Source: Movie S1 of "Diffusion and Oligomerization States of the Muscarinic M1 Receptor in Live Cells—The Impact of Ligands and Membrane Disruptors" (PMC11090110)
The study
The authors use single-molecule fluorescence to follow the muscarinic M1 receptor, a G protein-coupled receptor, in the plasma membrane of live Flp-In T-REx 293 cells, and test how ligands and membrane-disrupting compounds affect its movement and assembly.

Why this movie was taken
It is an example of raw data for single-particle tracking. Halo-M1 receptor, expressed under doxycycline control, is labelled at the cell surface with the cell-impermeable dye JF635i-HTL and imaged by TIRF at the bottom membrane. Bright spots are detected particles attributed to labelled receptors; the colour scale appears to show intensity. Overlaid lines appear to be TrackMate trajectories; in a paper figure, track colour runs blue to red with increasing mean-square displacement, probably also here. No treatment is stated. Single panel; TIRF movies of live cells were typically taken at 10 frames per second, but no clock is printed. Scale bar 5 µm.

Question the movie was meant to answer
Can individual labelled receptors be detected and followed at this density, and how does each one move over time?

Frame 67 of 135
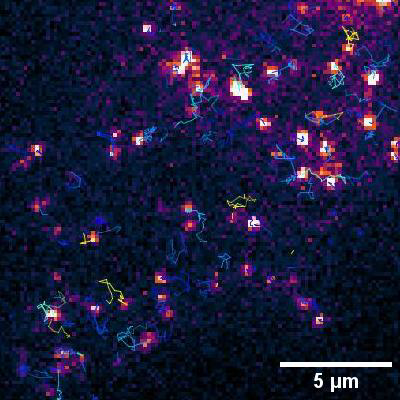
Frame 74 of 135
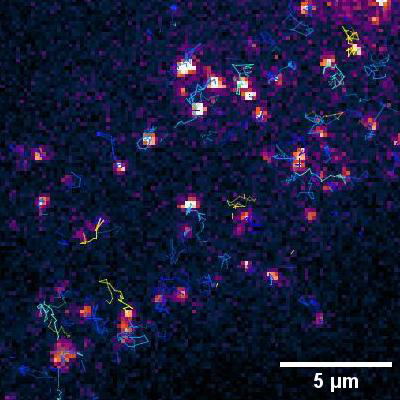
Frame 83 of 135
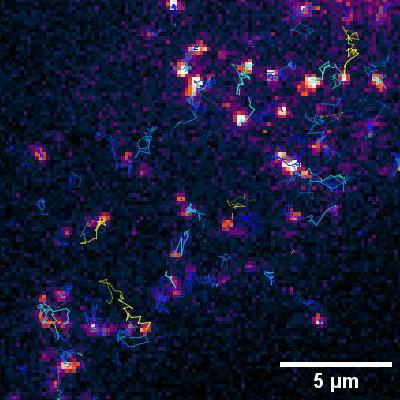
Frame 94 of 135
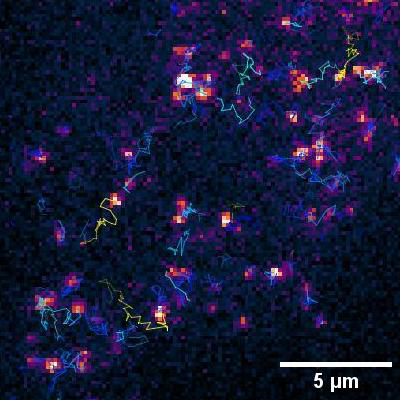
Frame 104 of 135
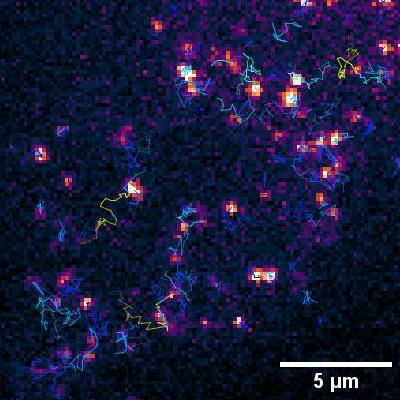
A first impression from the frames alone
Receptor held in one place for about 60 frames, then apparently let go. The notes treat this receptor in separate pieces. In the sampled frames a spot sits at the same place, within about 0.2 µm for most of the time, from about frame 66 to frame 127. It repeatedly dims and recovers in place. Between about frames 129 and 135 it is found roughly 0.3 to 0.65 µm away. At an assumed 10 frames per second and the typical mobility estimated in the summary, a free receptor should travel well over a micrometre in that time, so a real hold is likely. The late displacement argues against dye stuck to glass and fits release from a coated pit, a membrane-skeleton tether or an adhesion-associated site. It could also be a new receptor arriving as the old one goes dark.

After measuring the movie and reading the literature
One receptor lingers; its release is not shown
A receptor spot at a live cell's edge stays within about 0.2 µm for most of 5.6 seconds, but several other spots in the film stay as still, as the paper's slow and confined states predict, and its "release" at the end could be a hop or a neighbour lighting up.

Two things cannot be tested here: whether the spot is the same molecule across dark frames, and what holds it. One control also came out against my first reading, that several receptors share a slow zone. A neighbour lies within 1.1 µm of this spot in 11 of 72 frames, against 45% for spots elsewhere, and in 3 of 32 against 39% in frames without drawn tracks. I have dropped that reading.

The stay itself is seen, in one spot of one cell. From frame 72 to 127 it is found in place in 55 of 56 frames. Frames 1-35 are the same images as 101-135 without drawn tracks, which allows a clean measurement: 0.134 µm rms over 27 frames, and a mean-square displacement that stops rising near 0.045 µm².

It is less special than it looked. In the track-free frames, 4 of 24 trackable spots are this still, and this one is fourth. Fast receptors never are in simulation. Slow ones would give at least one such 27-frame stretch among 57 tracks with probability 0.95, and a 56-frame stretch within 0.17 µm among 21 tracks with probability 0.08. Over 56 frames this track is the tightest of 21, but its ungated value, 0.178 µm, just misses that limit. The confined state fits best; slow diffusion is not firmly excluded.

The release is one step of 0.48 µm between frames 127 and 128, without stage drift. The spot then rests until 131, is blank for two frames, and reappears 0.64 µm from the hold. A second spot was resolved nearby in five earlier frames (84-87, 91), 0.08 µm from the final place; 7% of random directions would match as well. The closeness of the 128-131 position to that at frames 59-68 means nothing, since half of random directions do as well. Release, hand-over and a short hop remain about equally likely.

The source paper reports the confined state and switching out of it. Its diagram implies a mean dwell of 1.4 s, so a 56-frame dwell has probability 0.017 per episode, but the authors warn that dwell times are less robust. Figures 1-5 and the supplement's text do not address this site. Temporary arrest is known for opioid receptors, lipid-anchored proteins and KRas. The other two movies cannot test repetition. What is left as new is a single long example. The practical note is that the movie has 100 unique frames, not 135.

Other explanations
For the late shift (1 event; shares of that question):
1. Release into faster motion: 35%. For: 0.48 µm step without drift; a move >0.55 µm in 8 frames occurs in 0.1-0.4% of runs at D=0.010-0.013, 12% at 0.04, 52% at 0.14. Against: it rests for 4 frames after the step; 8 frames remain, 2 blank.
2. Hand-over to another molecule: 35%. For: a partner 0.56 µm away at 84-91, 0.08 µm from the final position (7% expected by random direction, a check, one comparison chosen afterwards). Against: few neighbours here; one spot must vanish and the other appear in the same frame.
3. Hop within one small zone: 30%. For: the 128-131 position lies 0.20 µm from that at 59-68. Against: 51% of random directions do as well, so this is no evidence.
For the hold:
4. Slow free diffusion picked as the extreme: about 20%; see selection test.
5. Several molecules in turn: about 10%; low local crowding argues against.
6. Dye on glass: under 5%; excursions of 0.1-0.3 µm, low signal in controls.
7. Stage drift for the shift: under 2%.
8. Coated pit, tether, adhesion: cannot tell.

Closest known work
Nearest, opened: PMC11090110 (source). Same receptor, confined state and switching. It differs only in giving population statistics; left as new is one long example.
PMC6514008 (opened): mu opioid receptor in mobile and immobile states at rest, tracks split into free and confined stretches; quantum-dot label, and no mobility state could be assigned to clathrin capture.
PMC5691105 (opened): prion protein and Thy1 arrest repeatedly for about 1 s; lipid-anchored proteins, faster imaging.
PMC7060040 (opened): KRas immobile sites nested in slower domains; an inner-leaflet protein.
Abstracts only: PMC4648588, PMC3605596, PMC9320997.

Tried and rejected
Withdrawn: my earlier 'small zone shared by several receptors'. Neighbours are fewer than in the field (11 of 72 against 45%; 3 of 32 against 39%), and 51% of random directions reproduce the 0.20 µm match. Withdrawn as evidence: some persistent sites in a check, since (99,222) has drawn yellow lines nearby in 34 frames that the red channel keeps; (86,303) is real in track-free frames. First detector script failed, replaced. Single-track linking merged spots. MSD in a check was truncated at 0.35 µm. Drift rejected. Saturated display prevented counting molecules by intensity. Search for hot spots returned nothing relevant.

